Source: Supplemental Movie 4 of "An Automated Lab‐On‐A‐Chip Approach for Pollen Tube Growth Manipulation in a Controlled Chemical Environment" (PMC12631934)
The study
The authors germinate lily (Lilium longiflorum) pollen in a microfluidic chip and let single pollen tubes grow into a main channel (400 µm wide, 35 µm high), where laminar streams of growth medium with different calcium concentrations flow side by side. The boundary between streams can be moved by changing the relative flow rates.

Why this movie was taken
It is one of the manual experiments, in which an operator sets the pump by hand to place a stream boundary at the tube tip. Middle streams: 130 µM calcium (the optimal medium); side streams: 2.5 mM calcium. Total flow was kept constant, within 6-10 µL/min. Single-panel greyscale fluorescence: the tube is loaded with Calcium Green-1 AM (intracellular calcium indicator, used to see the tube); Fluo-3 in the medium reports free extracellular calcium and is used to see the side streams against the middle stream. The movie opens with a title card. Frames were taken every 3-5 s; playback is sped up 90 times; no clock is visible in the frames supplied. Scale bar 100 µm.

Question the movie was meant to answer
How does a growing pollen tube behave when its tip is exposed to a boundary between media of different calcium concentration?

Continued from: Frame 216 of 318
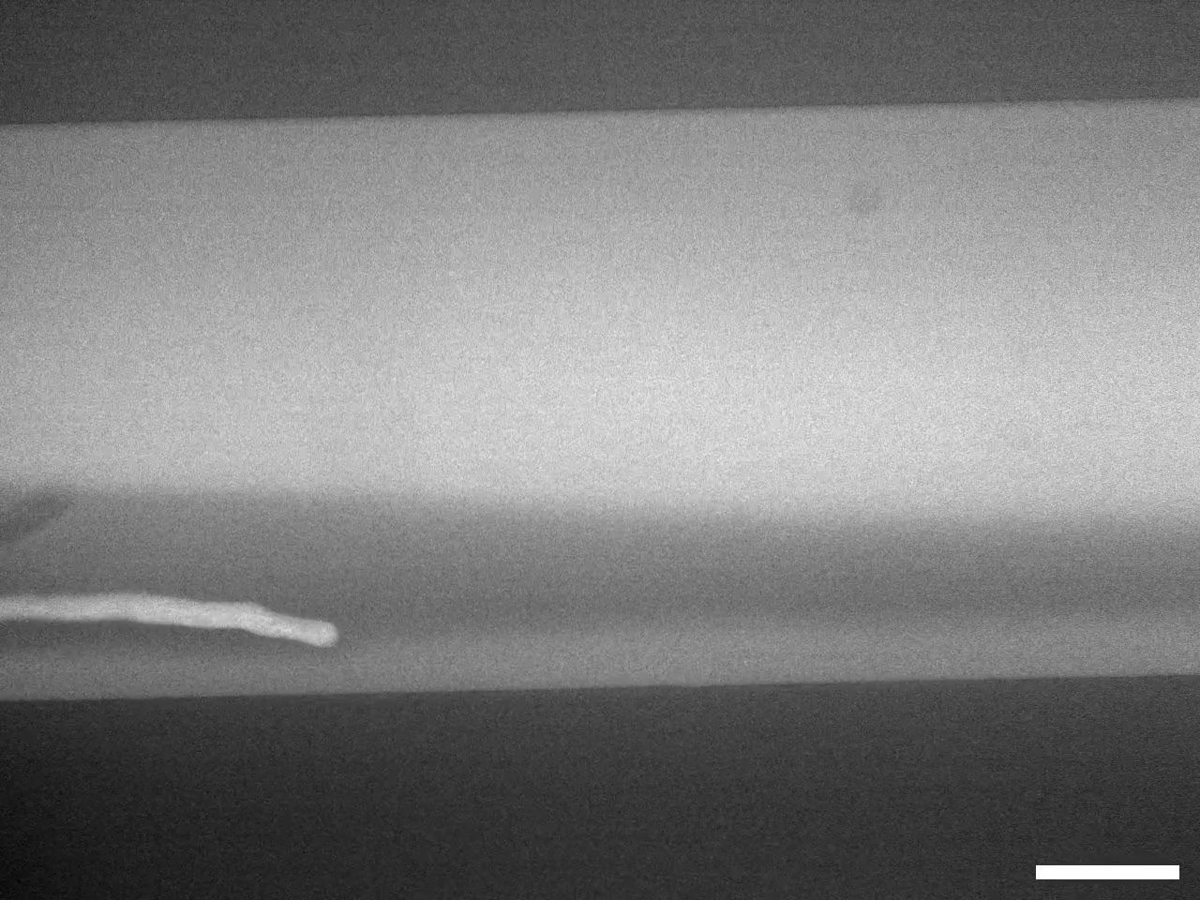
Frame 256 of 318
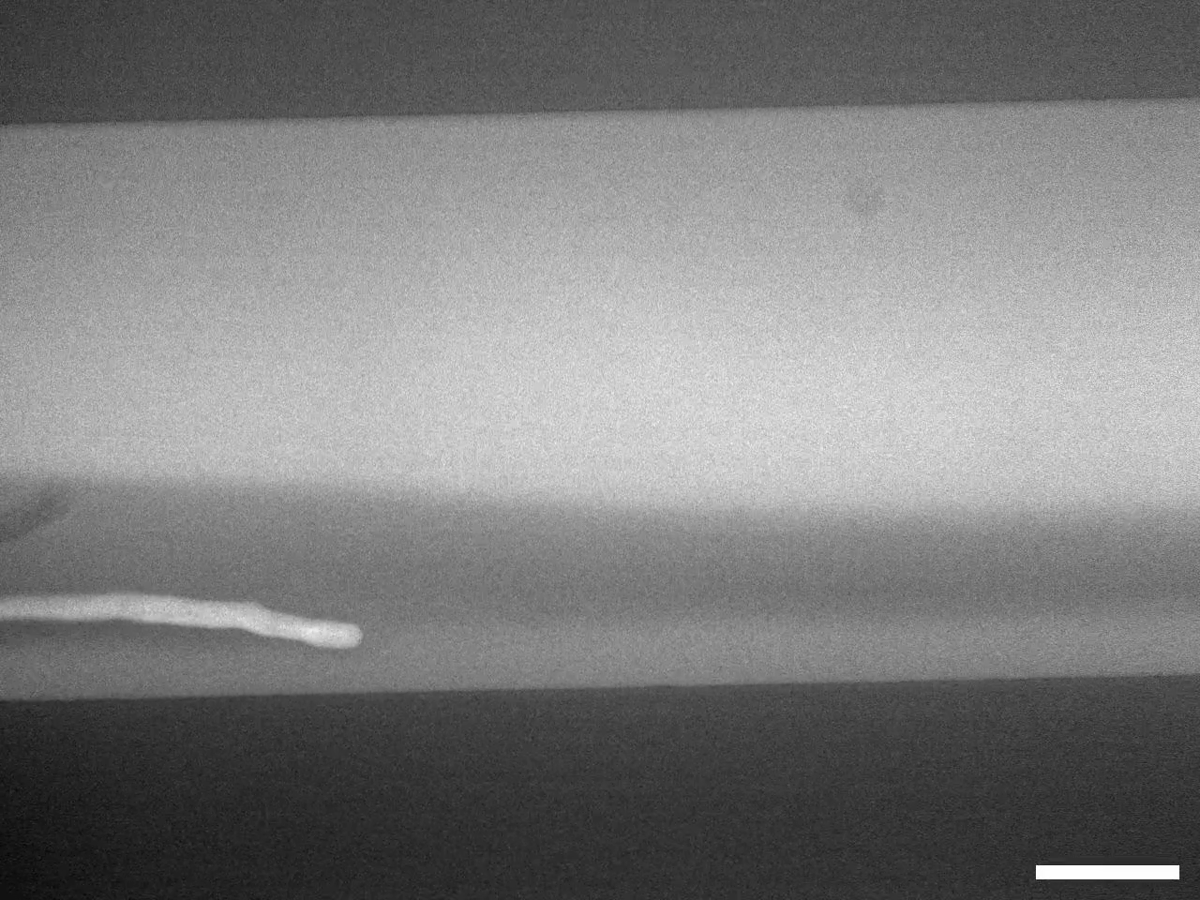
The pollen tube has now begun a second turn, its newest wall running nearly parallel to the channel instead of heading into the second calcium-rich stream. The apex advances about 17 µm lengthwise in 2-3.3 min (roughly 5-8 µm/min), with almost no further sideways movement. The older hook and shank stay put, so the new curve comes from growth rather than the flow pushing the cell.

The exposure rises as the tube turns. Fluo-3 shows the stream spreading further over the tip, then drawing back only partly, so calcium around the whole dome ends higher while the wall-facing flank remains the richer one. Elongation does not visibly slow. To bend this way, the growth centre must have moved toward the lower-calcium side. The first bend also led away from the nearer stream. Together they fit avoidance of high calcium, but redirected exocytosis and stiffening of the calcium-facing side of the dome would look alike here. Spontaneous straightening or an effect of flow on the growing tip remains possible.

The newest 20-30 µm becomes brighter in Calcium Green-1 than the older shank and stays so. This segment has regained full width and lies in brighter medium, so a calcium rise is not shown, and there is still no peak at the extreme tip.

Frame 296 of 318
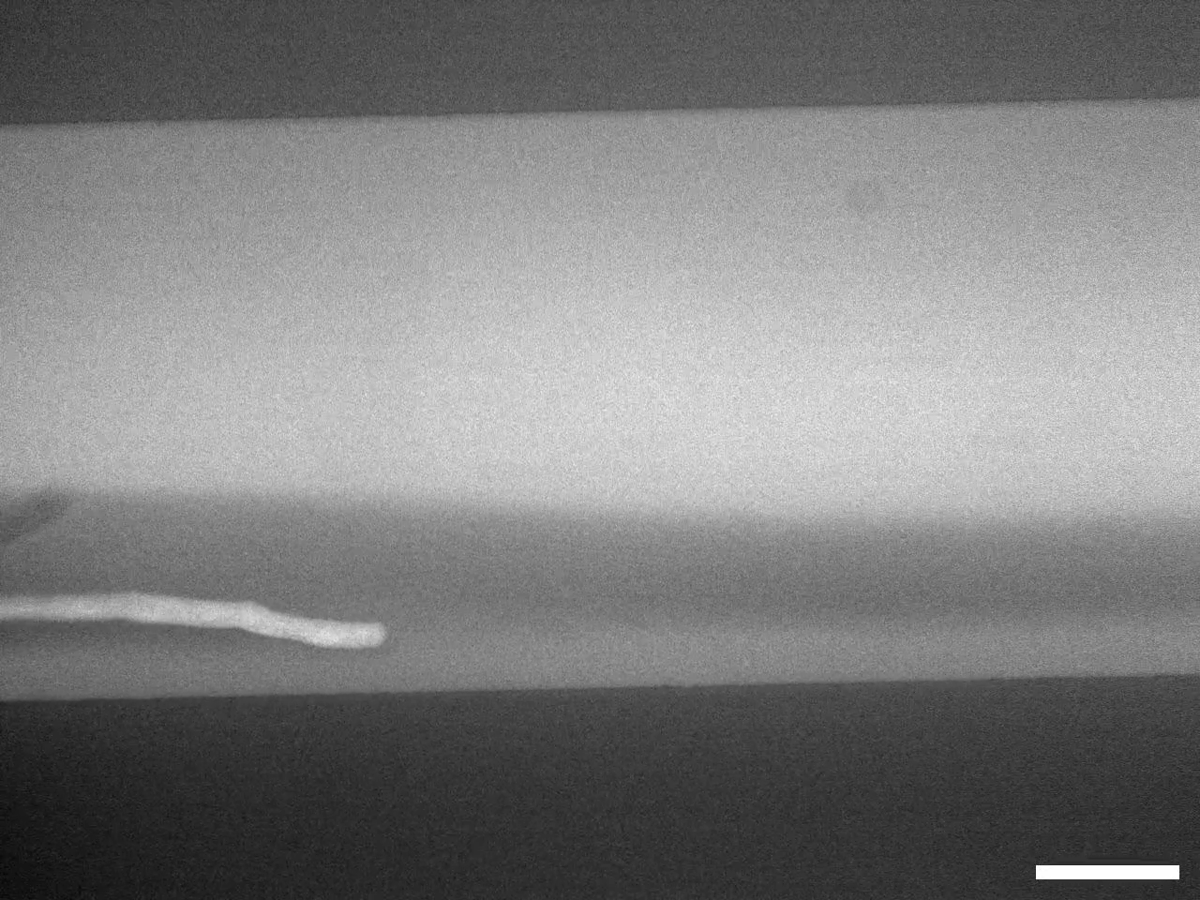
The pollen tube completes its second turn and keeps growing, with its newest wall now parallel to the channel and perhaps tilted slightly toward the low-calcium medium. The apex advances another 17 µm or so in 2-3.3 min (roughly 5-8 µm/min), without a pause. Both bends stay in place behind it, so turgor is stretching only the dome while the older wall holds its shape.

The curve is away from the second calcium-rich stream, continuing the shift of growth toward the lower-calcium side. The channel wall is still about 30 µm from the wall-facing flank, so contact with it did not deflect the tip. Flow alignment and spontaneous straightening remain possible.

Fluo-3 shows the tip staying within the stream's diffuse edge throughout, with only small swings: calcium is raised all around the dome, but the wall-facing flank always meets more. The turn is therefore completed in a lasting gradient. Steady elongation suggests that secretion and wall yielding tolerate this level of calcium while growth direction changes. Calcium Green-1 shows no further apical change, leaving the internal signal unresolved.

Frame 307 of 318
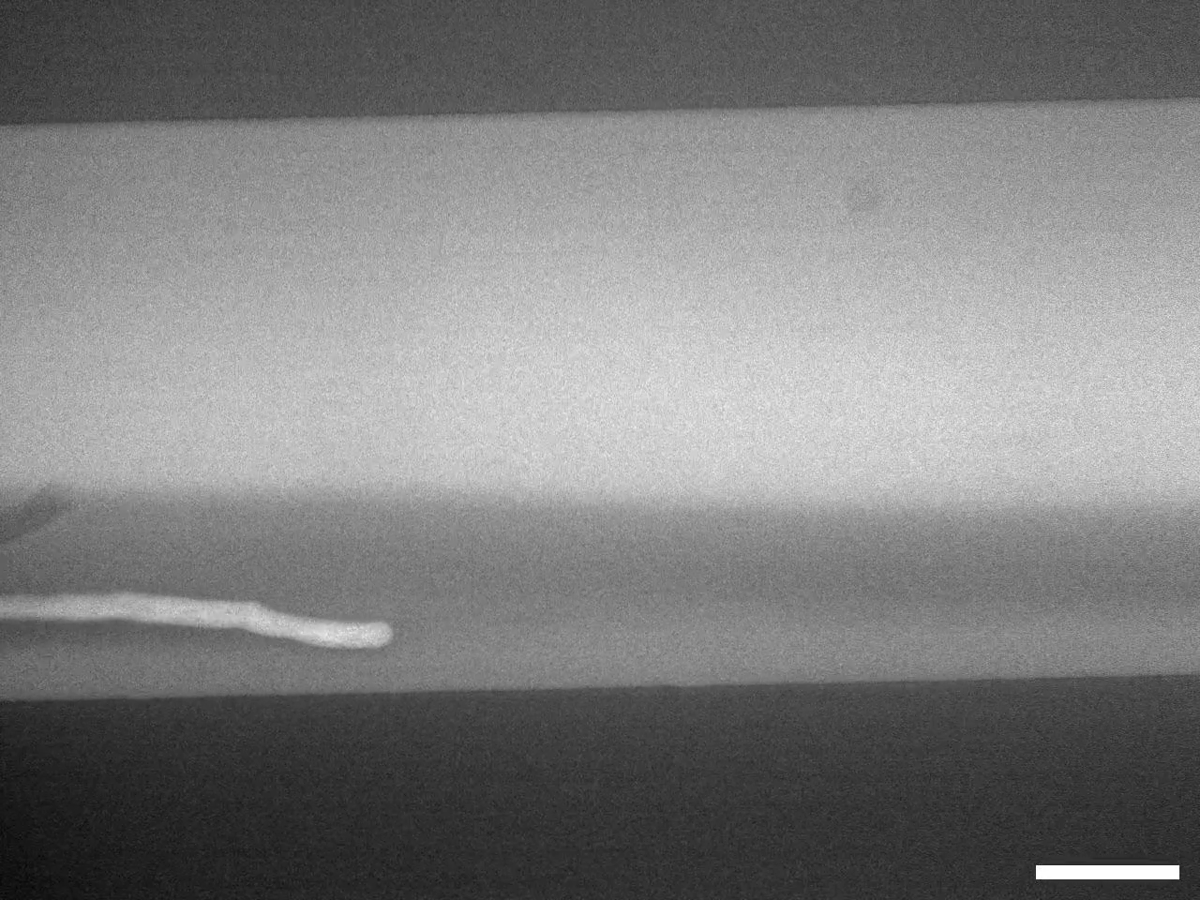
The pollen tube keeps elongating along the channel at an unchanged pace while its growth zone stays in the diffuse edge of the second calcium-rich stream. The apex adds about 4-5 µm in 33-55 s (roughly 5-8 µm/min), and both bends stay where they were, so secretion still feeds only the dome.

Fluo-3 shows the calcium around the tip holding nearly steady, with one brief small dip. The wall-facing flank still meets clearly more calcium than the mid-channel flank, so the external difference that accompanied the second turn has not gone away.

The newest wall stays nearly parallel to the channel, perhaps tilted a few degrees toward mid-channel. That would continue the drift away from this stream, but 5 µm is only about a third of a tube diameter, too little to show whether steering goes on or has ended. Calcium Green-1 shows no sustained apical change.

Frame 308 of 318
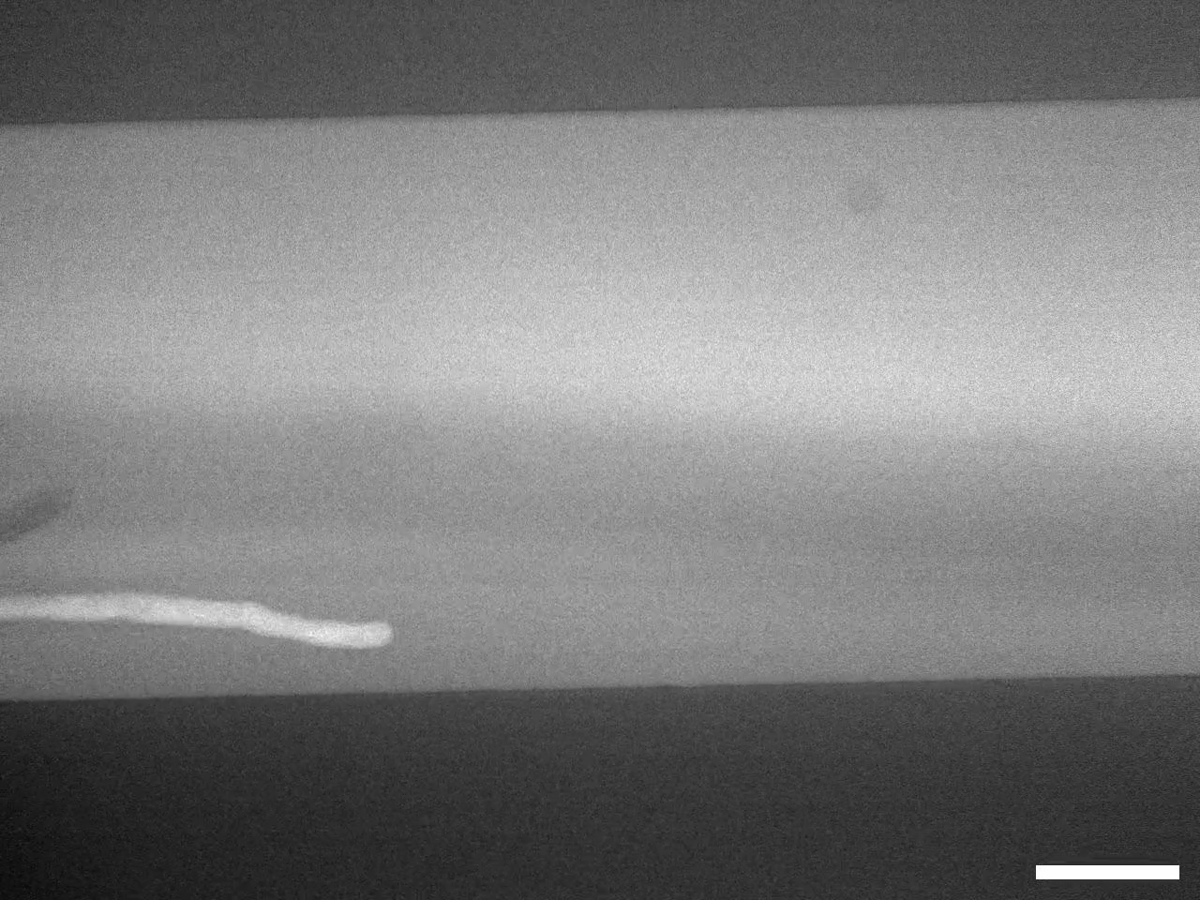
The pollen tube's growth zone is now well inside the second calcium-rich stream, so calcium is probably high and nearly even around the whole dome, leaving little external difference to steer by. Within one frame interval (3-5 s), Fluo-3 shows this stream's diffuse edge moving roughly 40 µm further toward mid-channel and the opposite boundary retreating about 50-60 µm. The operator's flow change must cause this, since growth is far too slow and diffusion would blur the edges rather than carry both the same way. The darker, calcium-poor strip along the shank's wall-facing side also disappears, so the older part of the cell is now immersed too, although its set wall should not bend in response.

The tip shows no measurable advance or turn. At its earlier pace it would add only about 0.4 µm, so this is not evidence of arrest. The shank does not shift either, so the cell was not visibly pushed aside. Calcium Green-1 shows no clear apical rise, and any growth response would need longer to appear.

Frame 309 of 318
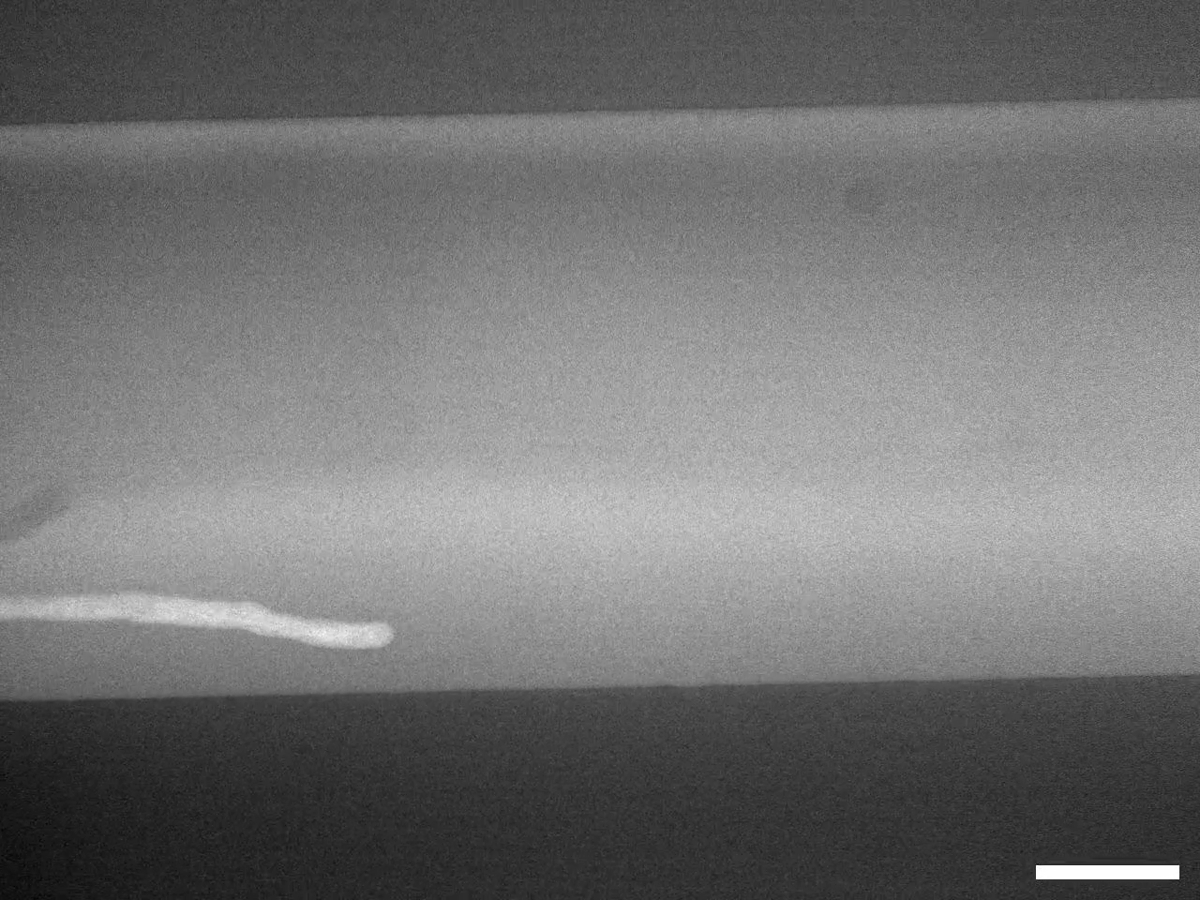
The pollen tube's growth zone is now deep inside the second calcium-rich stream, far from any boundary, so the external calcium around its dome is probably high and close to uniform. Within one frame interval (3-5 s), Fluo-3 shows this stream spreading across most of the channel. The opposite stream shrinks to a thin strip along the far wall, its boundary retreating roughly 180 µm, and the low-calcium medium is carried there too. The new edge is far broader than the earlier boundaries; perhaps the media have mixed more before reaching this stretch, or the streams overlap across the channel's height.

The apex stays within about 1 µm of its last position and keeps its heading, which is all that normal growth would produce in this time. Neither bend moves, so even this large redistribution of flow did not visibly displace the cell, supporting growth as the source of the later turn. Calcium Green-1 shows no clear apical surge, so no rapid calcium response is evident at this resolution.

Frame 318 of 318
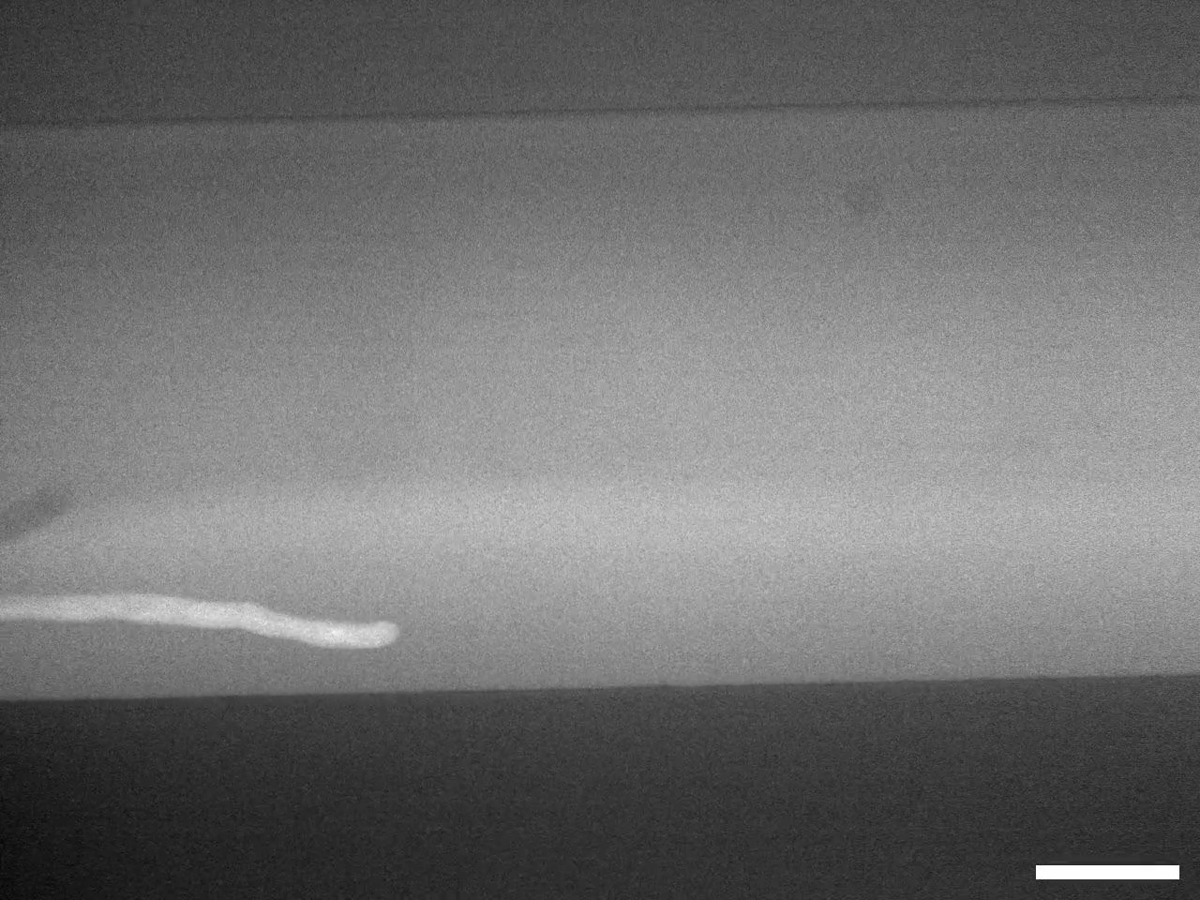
The pollen tube keeps growing while its dome sits deep in calcium-rich medium, so raised external calcium has not visibly stalled secretion or wall yielding. The apex adds about 4 µm in 27-45 s (roughly 5-8 µm/min), similar to before, although modest slowing could go undetected. Fluo-3 shows the last strip of the opposite stream fading early in the interval; a dim, broad zone remains toward that wall, probably displaced low-calcium medium, far from the tip.

The newest wall keeps its heading, perhaps tilted very slightly toward mid-channel. With little external difference across the dome, no strong turn is expected, but this is only a quarter of a tube diameter, too little for a test. Calcium Green-1 shows no clear apical change.

Overall, this tube bent twice, each time away from the nearer calcium-rich stream. Its growth centre shifted toward lower calcium, but the bends cannot tell redirected exocytosis from stiffening of the calcium-facing side of the dome. The first hook formed after the gradient had left the tip; the second developed within a lasting one and is the better evidence. One tube, without a uniform-calcium control, cannot exclude spontaneous wandering or flow effects.

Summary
A lily pollen tube is one cell that grows by tip secretion: vesicles fuse at the dome, turgor stretches the soft new wall, and older wall sets, preserving each change of heading. Times are from the 3-5 s frame interval. At frame 61 the tube lies nearly straight along the edge of a 2.5 mM calcium stream. A sideways push takes its tip out of the gradient within 20-30 s; only then does the newest wall hook by nearly 20° into the 130 µM medium (begun by frame 101, fixed by 131). A second calcium-rich stream then appears on the opposite side, covers the tip for about 1-1.5 min and withdraws to its edge by frame 176. Over the next 6-10 min (frames 176-296) the tube curves back until parallel to the channel, its wall-facing flank always meeting more calcium. From frame 308 calcium-rich medium floods the tip, without visible arrest. From frame 131 to 318 the apex adds about 75 µm (roughly 5-8 µm/min), so secretion and wall yielding continue through repeated calcium changes.

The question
Partly answered. Exposed to calcium boundaries, this tube kept growing and turned twice, each time away from the nearer calcium-rich stream (frames 75-131; 190-296). The bends formed in new wall while older wall kept its shape, so they are growth, not displacement. In the study's companion movies with 5, 10 and 20 mM side streams, tubes also bend away from the nearer stream, which supports avoidance. The cell's growth centre probably moved toward lower calcium: in Arabidopsis, exocytosis shifts to the side toward which the tube turns (PMC5698331). Stiffening of calcium-linked pectin on the calcium-facing side would bend it the same way, so the mechanism stays open. Causation is not shown: the first hook began about 0.5-1 min after the gradient had left the tip and around a push from the flow, and wandering or flow alignment could contribute to both. Calcium Green-1 revealed no guiding internal signal.

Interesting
1. Heading changed while elongation hardly did, even with the tip immersed (frames 138-158, 308-318). The cell may control where it secretes separately from how much, or buffer calcium influx. I am moderately sure that growth continued unchanged, but a modest slowing could be missed. Test: uniform calcium steps with faster imaging of the tip and a ratiometric calcium sensor.

2. New wall after the hook was narrow (about 15 µm), then the apex broadened to 17-18 µm and its Calcium Green-1 signal rose above the shank's (frames 190-236). The secretory zone may shrink when it reorients and then recover; the brightening is probably mostly thickness, but a calcium rise is possible. Confidence is low to moderate, since tilt out of focus could mimic the narrowing. Test: three-dimensional imaging of labelled vesicles or an active ROP GTPase reporter, with a ratiometric calcium sensor.

3. A calcium-poor strip lies between the shank and the nearby wall, and just beyond the tip the stream's edge shifts about 10 µm toward mid-channel (frames 164-307). The tube, filling nearly half the channel height, may hold the stream back and reshape its own gradient. I am fairly sure of the strip, unsure of its cause. Test: inert dye, flow modelling and a dummy fibre of equal width.

